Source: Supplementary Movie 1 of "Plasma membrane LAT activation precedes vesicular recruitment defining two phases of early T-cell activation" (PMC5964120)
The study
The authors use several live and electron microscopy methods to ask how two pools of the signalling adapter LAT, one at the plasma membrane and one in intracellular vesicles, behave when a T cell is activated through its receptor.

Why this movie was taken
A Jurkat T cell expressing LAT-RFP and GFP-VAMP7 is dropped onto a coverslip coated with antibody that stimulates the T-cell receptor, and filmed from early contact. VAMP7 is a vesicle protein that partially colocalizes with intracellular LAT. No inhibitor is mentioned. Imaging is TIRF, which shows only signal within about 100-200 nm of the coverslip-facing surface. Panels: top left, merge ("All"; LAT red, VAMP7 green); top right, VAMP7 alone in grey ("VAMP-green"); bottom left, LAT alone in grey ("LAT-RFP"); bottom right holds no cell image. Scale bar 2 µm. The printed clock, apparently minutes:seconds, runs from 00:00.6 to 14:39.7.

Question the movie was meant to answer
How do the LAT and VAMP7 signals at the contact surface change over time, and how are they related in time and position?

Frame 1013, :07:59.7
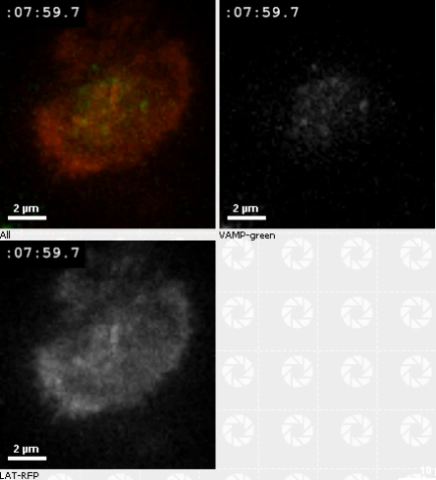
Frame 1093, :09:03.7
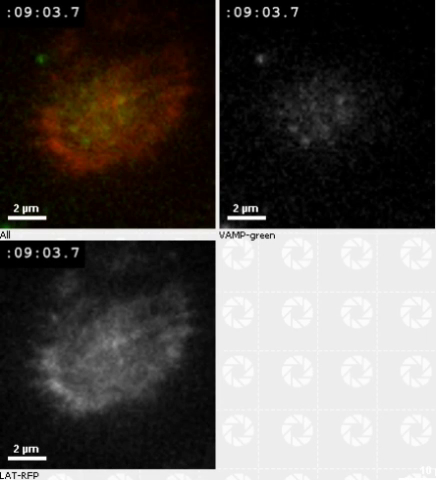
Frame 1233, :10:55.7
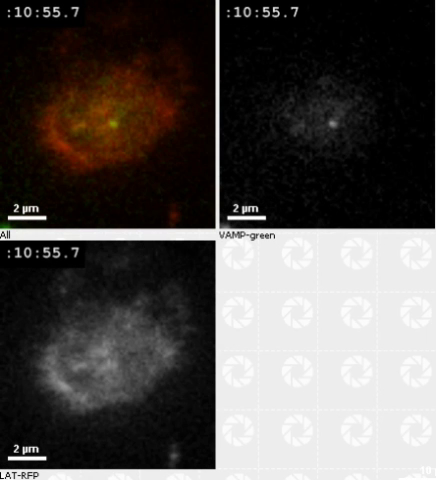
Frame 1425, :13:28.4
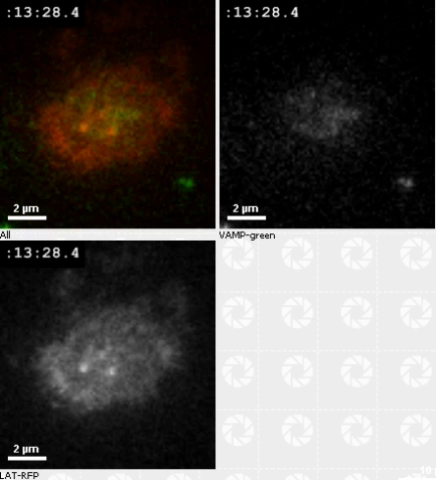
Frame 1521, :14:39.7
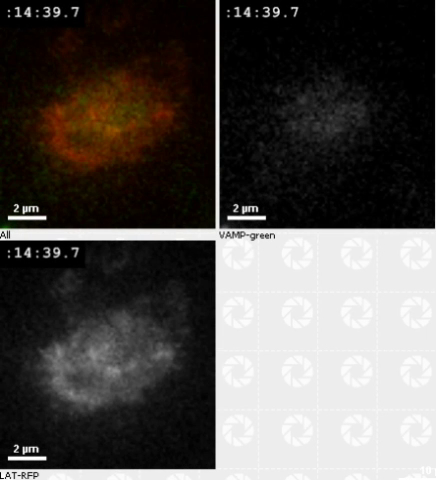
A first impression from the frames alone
LAT and VAMP7 brighten together as neighbours, about 0.4-0.5 µm apart, before later overlapping. Seen: at 12:23 a compact LAT spot and a VAMP7 focus are both bright but side by side. A brighter LAT patch lies beside VAMP7 foci at 12:55, and by 13:28 LAT resolves into two spots about 1.5 µm apart, one almost exactly at the 12:23 LAT position. The notes report true overlap at 14:15-14:31. That overlap argues against a constant channel misalignment. Inference: a LAT assembly may form next to an anchored VAMP7 compartment, either because cargo is released into adjacent membrane or because signalling assembly and vesicle tethering share a cortical site. This differs from simple one-vesicle-carries-both delivery.

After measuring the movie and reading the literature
LAT flares beside a VAMP7 vesicle, once
Late in T-cell activation, one vesicle carrying VAMP7 and one spot of the signalling adapter LAT grow bright together about half a micrometre apart; this was seen in 1 of 44 VAMP7 events in one cell, chance is not excluded, and it resembles the LAT "flares" at vesicle contacts that the paper already describes.

Deciding tests come first. Whether LAT is released from a vesicle, gathers in membrane or sits on a second compartment needs simultaneous registered imaging, a fusion reporter, a membrane dye and a phospho-LAT reporter. None exists for this movie. The test that could be run, comparison with every other VAMP7 event, went partly against the finding.

In a T cell spread for twelve minutes, a VAMP7 focus and a LAT spot brighten side by side. Fits put them 0.44-0.49 um apart for three images (frames 1330-1348), about 8 s apart. Both peak in the same image; each is nearly absent at the other's centre, and mean LAT over the central cell is flat. The pair is real in the pixels and not readily explained by bleed-through or a focus change. A shifted channel is also unlikely: the channels align on average to 1-2 pixels, and the two signals coincide at 1318 and again at 1489-1510.

The description needs correcting. Overlap comes first as well as last, and the gap widens to 0.89 um before closing. The link is brief: correlation is 0.85 around the event and 0.25 from frame 1369 on, and LAT flares again with little VAMP7 at 1429-1438.

It is 1 of 44 VAMP7 events in one cell to have both a bright and a correlated LAT neighbour. The timing alone is ordinary: 4 of the other 43 events, and at least 12% of cell area in the same frame, correlate as well. About 5% of the area has as bright a neighbour, and 91 of 102 focus detections have no LAT peak within 0.55 um. In Movie 2, with panels properly registered, Grb2 is highest at the centre of 232 VAMP7 foci and falls away, with no ring. Chance is thus a serious rival.

If the pair is linked, the paper gives the most economical reading. It describes late LAT flares when VAMP7 vesicles touch the surface: both signals rise, LAT separates from VAMP7 and sits at the vesicle tip, and nearby plasma membrane appears to contribute. Supplementary Fig. 4 marks LAT at the junction, and Supplementary Fig. 5a shows LAT and VAMP7 peaking together in TIRF. The authors say they cannot tell membrane LAT from vesicle LAT.

What remains new is only a wider sideways gap, in one pair, than the published examples appear to show. I score it as a low-interest new case of a known kind.

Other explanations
1. Chance neighbours: a VAMP7 vesicle and an independent LAT spot, about 30%. For: 4 of 43 other events and at least 12% of same-frame area correlate as well; 4.6% of area has as bright a LAT neighbour; 91 of 102 focus detections have no close LAT; correlation is lost after 1369; the pair was picked by eye. In the correlation map for 1270-1408 the best LAT pixel is elsewhere, (133,120). Against: brightest LAT neighbour of 44 events; at that exact LAT pixel only 0.14% of cell pixels correlate as well, an optimistic figure because the site was chosen.
2. One tubular or multi-domain compartment, or two tethered ones, entering the TIRF zone together, about 20%. For: simultaneous rise, overlap before and after, variable gap; vesicular LAT only partly overlaps VAMP7. Against: no bridge is resolved; LAT later brightens with little VAMP7.
3. Misregistration or sequential exposure, about 3%. For: debris is split between colours at 952-958; Methods name one EM-CCD and no TIRF registration. Against: average cross-correlation peaks at 1-2 px, not 9; coincidence at 1318 and 1489-1510; near-stationary foci at 1330-1348.
4. Bleed-through, fold or closer contact, about 2%. The exclusive sites argue against bleed-through; a local fold raising only LAT is untested.

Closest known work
Nearest: PMC5964120 (opened), the source paper: same proteins and cell line, LAT and VAMP7 rising together late, LAT at the vesicle tip or junction. What is left as new is only the wider sideways gap in one pair. PMC7916135 (opened at passages): TIRF of LAT-mCherry/VAMP7-GFP in Jurkat; they arrive and move together, and synaptic LAT is 'close to' VAMP7 compartments; read as the same vesicles. PMC6599081 (opened at passages): LAT/VAMP7 vesicles tethered by GMAP210 for delivery to the synapse; no VAMP7-offset flare in the passages. PMC7870797 (opened at passages; same group's review): LAT oscillations at microclusters coincident with vesicle contact, docking or kiss-and-run. PMC7351954, PMC6692471 (search entries only).

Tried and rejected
Constant misregistration (cross-correlation 1-2 px), panel misalignment and whole-cell focus change: rejected. General flanking rule: not found. LAT around 102 focus detections is 0.23, 0.22, 0.16, 0.07 at 0.08-0.55 um against null 0.09-0.10 (sd 0.10-0.03), a weak centred excess, then slightly below null at 0.71-1.03 um. The visible overlap at 1030 is found by the same peak search.
Corrections to my own work: the a check Movie 2 profile used crops misaligned by about 2 px in each direction (about 0.5 um) and is withdrawn; a check registered the panels (r=0.995 and 0.986) and replaces it. In a check the 'both = 0.000' null is not used: the value compared was rounded, so placements sharing the same LAT peak can fail it. One entry in a check (frame 1069) had a mistaken frame index and is dropped. Earlier coupling at the site (1069-1258): r=0.31, although a 0.37 um pair appears at 1189. Fit errors of 0.01-0.02 um ignore compression and upsampling.

